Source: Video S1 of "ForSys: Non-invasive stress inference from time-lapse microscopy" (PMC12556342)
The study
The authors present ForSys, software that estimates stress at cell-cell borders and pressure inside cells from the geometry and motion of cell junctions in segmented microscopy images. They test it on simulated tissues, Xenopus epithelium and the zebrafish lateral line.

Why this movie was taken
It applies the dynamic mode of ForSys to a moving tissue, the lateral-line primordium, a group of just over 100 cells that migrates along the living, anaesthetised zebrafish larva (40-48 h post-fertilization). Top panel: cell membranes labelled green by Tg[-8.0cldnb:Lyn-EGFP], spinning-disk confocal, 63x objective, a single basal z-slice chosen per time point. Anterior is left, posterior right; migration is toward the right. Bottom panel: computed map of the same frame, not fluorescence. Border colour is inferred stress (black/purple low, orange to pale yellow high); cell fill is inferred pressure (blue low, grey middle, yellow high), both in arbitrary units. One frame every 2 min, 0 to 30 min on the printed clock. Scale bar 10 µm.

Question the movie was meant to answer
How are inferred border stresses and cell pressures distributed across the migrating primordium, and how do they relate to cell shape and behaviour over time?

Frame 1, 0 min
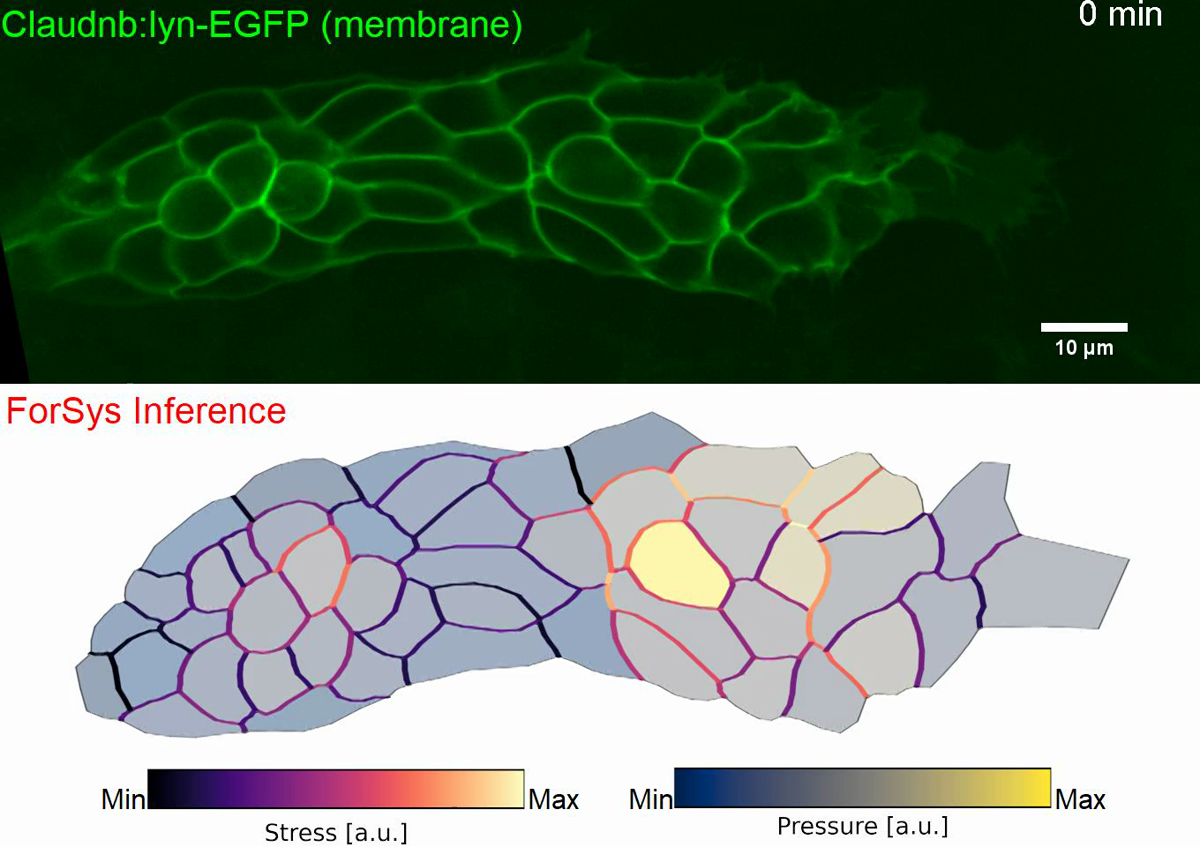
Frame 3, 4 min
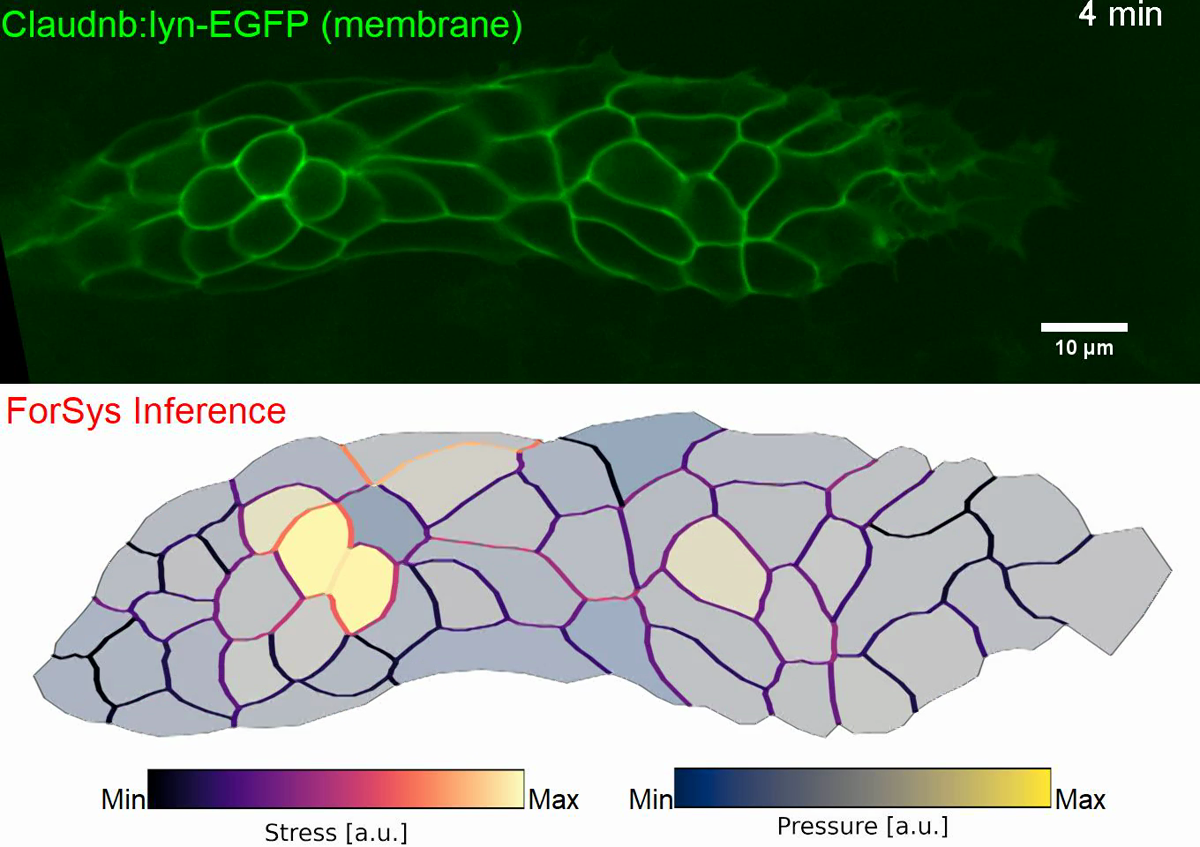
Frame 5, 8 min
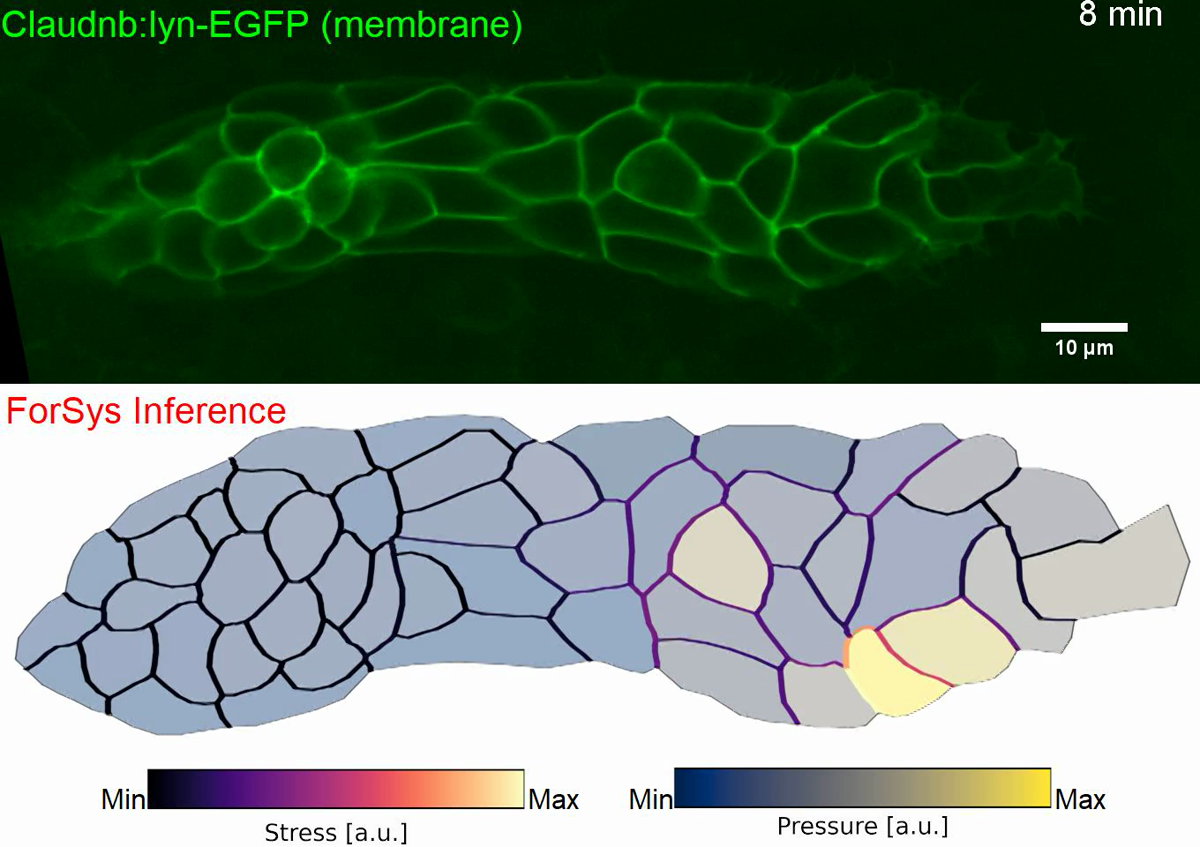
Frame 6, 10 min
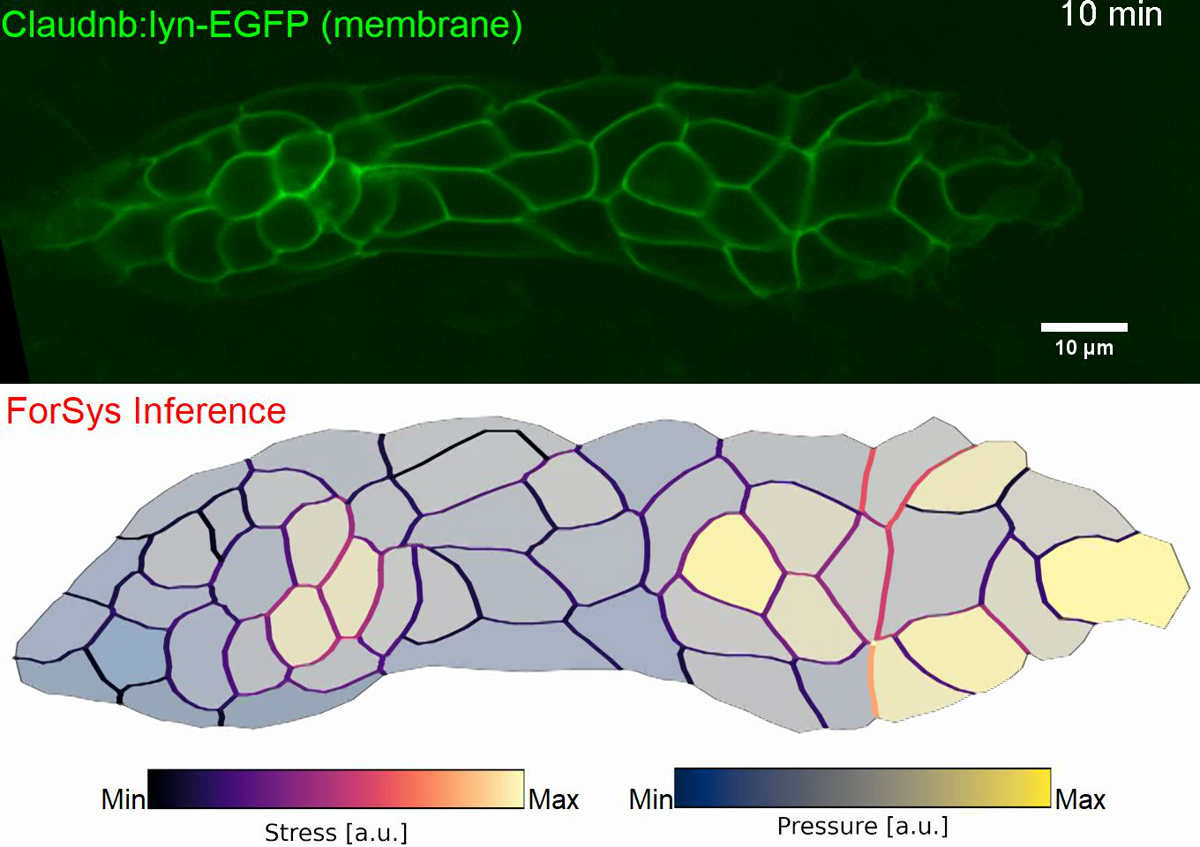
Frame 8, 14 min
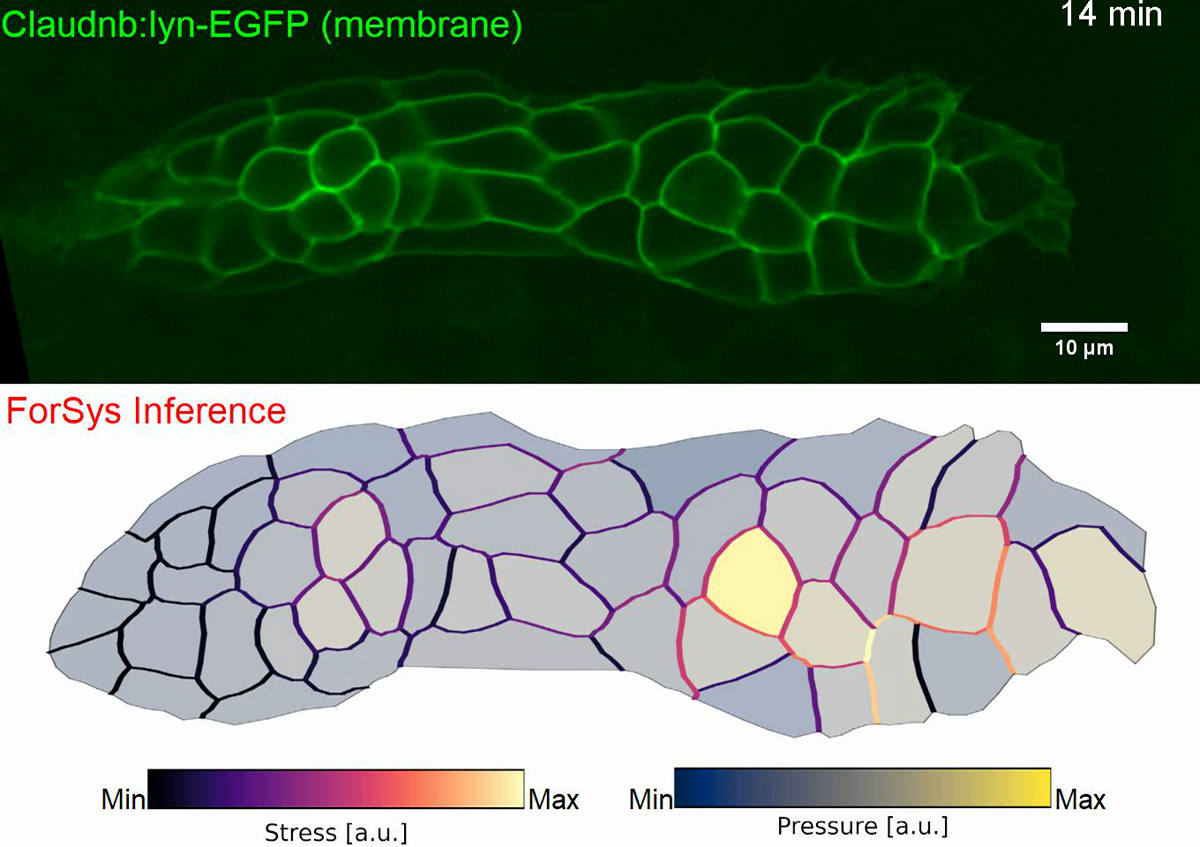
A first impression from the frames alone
Inferred stress in the trailing cluster rises and falls about every 8 min. Seen: the cluster's border stress is high around 2-6, 12, 20-22 and 28-30 min, with troughs at 8, 16-18 and 24 min. Some of its troughs coincide with front peaks, but both ends are raised at 12 and 26 min, so this is not a strict seesaw. The notes called these erratic swings; read in order, the spacing is fairly regular. Established: actomyosin in many epithelia pulses over minutes, so a tissue rhythm is conceivable. Inference: the cluster could be contracting in pulses as it moves. However, its outlines barely change during the swings, each map spans its own range, and only about three and a half cycles are seen. Periodic slice choice, segmentation, ill-conditioned inference or chance could also produce it.

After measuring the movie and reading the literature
Eight-minute stress rhythm is probably a software effect
The calculated stress map of one migrating group of fish cells does brighten and fade at its rear about every eight minutes, but recalculating stress from the same cell outlines does not reproduce that swing in the rear cluster, so it probably comes from the calculation, though a real change is not excluded.

The deciding tests could not be run: I had no ForSys output, no myosin channel, one fish and no second movie. What follows separates what is in the map from what caused it.

The rear of the lateral-line primordium carries a rounded cluster, a forming sense organ. In the computed map its borders do darken and brighten. After decoding colours, registering meshes and tracking cells, core stress relative to the frame mean is 0.03, 0.00 and 0.50 at 8, 16 and 24 min, with highs up to 3.07. At 8 min 10 of 11 core borders are nearly dark, at 16 min 9 of 9, at 24 min none of 9, so the third trough is shallow. The swing survives ranking and removal of the brightest borders. Sixty-one per cent of power is at 8 min, shuffle p = 0.022, uncorrected for choosing the region afterwards; raw colour and the wider trailing region are not significant.

Pulsed contraction is not supported. Force balance solved independently on the same outlines, in four versions, gives core stress of 0.66-2.04 times the mean that follows the displayed series in none (r = -0.03 to 0.07). In a control, a similar swing written into synthetic junction angles was recovered with r = 0.53-0.70 at up to 10 degrees of noise. Displayed maps balance force worse than uniform tension in 16 of 16 frames. The method solves each frame separately with mean tension fixed, so rear and front must trade off (r = -0.88).

Several results go the other way. For the wider trailing region my static solution does correlate with the display (r = 0.59). The control loses the swing at 20 degrees of noise, compresses deep troughs, and loses most 8-min power, so absence of an 8-min peak in my solutions proves little. One-pixel jitter in my solver covers the displayed value in only 8 of 16 frames, and simulated mistracking was too weak. An artefact is therefore the likelier reading, about 65%, with its numerical cause unidentified.

The paper does not plot or discuss the rhythm. Figure 5E, a pressure-density plot, loses its rear peak in one frame only, the 12th, which matches none of the troughs. Noise sensitivity of force inference is known (CellFIT). What remains is a caution: do not read these maps as time courses without raw values and error estimates.

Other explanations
Real change of relative tension in the rear cluster, including pulsed contraction (about 15%). For: nominally non-random order, and the trailing-region correlation. Against: core stress recomputed from outlines does not follow it. No myosin channel; about 3.5 cycles at 4 frames per cycle. Core area gave r = 0.56, p = 0.03, but its jumps at 4, 20 and 22 min come from a label swap in my tracking, so it counts neither way.

Colour scaling or a few outlier borders alone (about 5%). Against: swing survives division by the mean and ranking and removal of the top 5%. A min-max offset model cuts CV to 0.16 but keeps 50% of power at 8 min, and that fit mostly pulls maps towards uniform.

Hand-chosen z-slices, focus or bleaching (about 8%). Slices were chosen by hand per frame. GFP brightness r = -0.16, p = 0.56; sharpness r = 0.37, p = 0.16, 8-min power 0.02 and 0.07. Chosen depth itself is not recorded, so this is not fully tested.

Jerky migration or stage steps through the velocity term (about 3%). Junction step against core stress r = 0.12, p = 0.65.

Junction mistracking: possible contributor to the main explanation. Dynamic fits the display better than static at 16 min (0.55 against 0.25), but simulated mistracking was too weak in my solver.

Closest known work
Nearest: PMC4055627 (CellFIT; passages opened). Same kind of inference; warns of noise and near-singular solutions and asks for condition numbers, residuals and standard errors; tension error 17% at its noise level 5. What is left as new is only this worked case: a rhythm in a published map that the outlines do not reproduce.

PMC13226890 (ForSys protocol; passages opened): plotting example normalises to each frame's maximum. PMC11668348 (review; passages opened): inferred stresses are relative. PMC13405218 (primordium rosette mechanics; passages opened): tension along the primordium opposes rosettes, and periodic slowing and speeding is noted in controls; no 8-min stress pulse in the passages read. PMC5110244 (zebrafish optic cup; passages opened): single-cell pulses, faster and mostly asynchronous. PMC4759631 (fly follicle; passages opened): real basal myosin oscillations in another tissue. PMC6787039 (validation of force inference): seen in search only, not opened.

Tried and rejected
My own earlier idea that a few extreme front borders push the rear down: rejected, the swing survives their removal. Using low 8-min power in my solver as evidence: dropped, the control shows it loses that power anyway. Reading Figure 5E as a 24-min dip: corrected to the 12th frame, 22 min. First colour decoding lost borders in dark frames, replaced. Equal-scale registration failed, replaced. Core area dropped for a label swap. Brightness, focus and speed not supported. Offset model and mistracking not sufficient. Searches: checks.

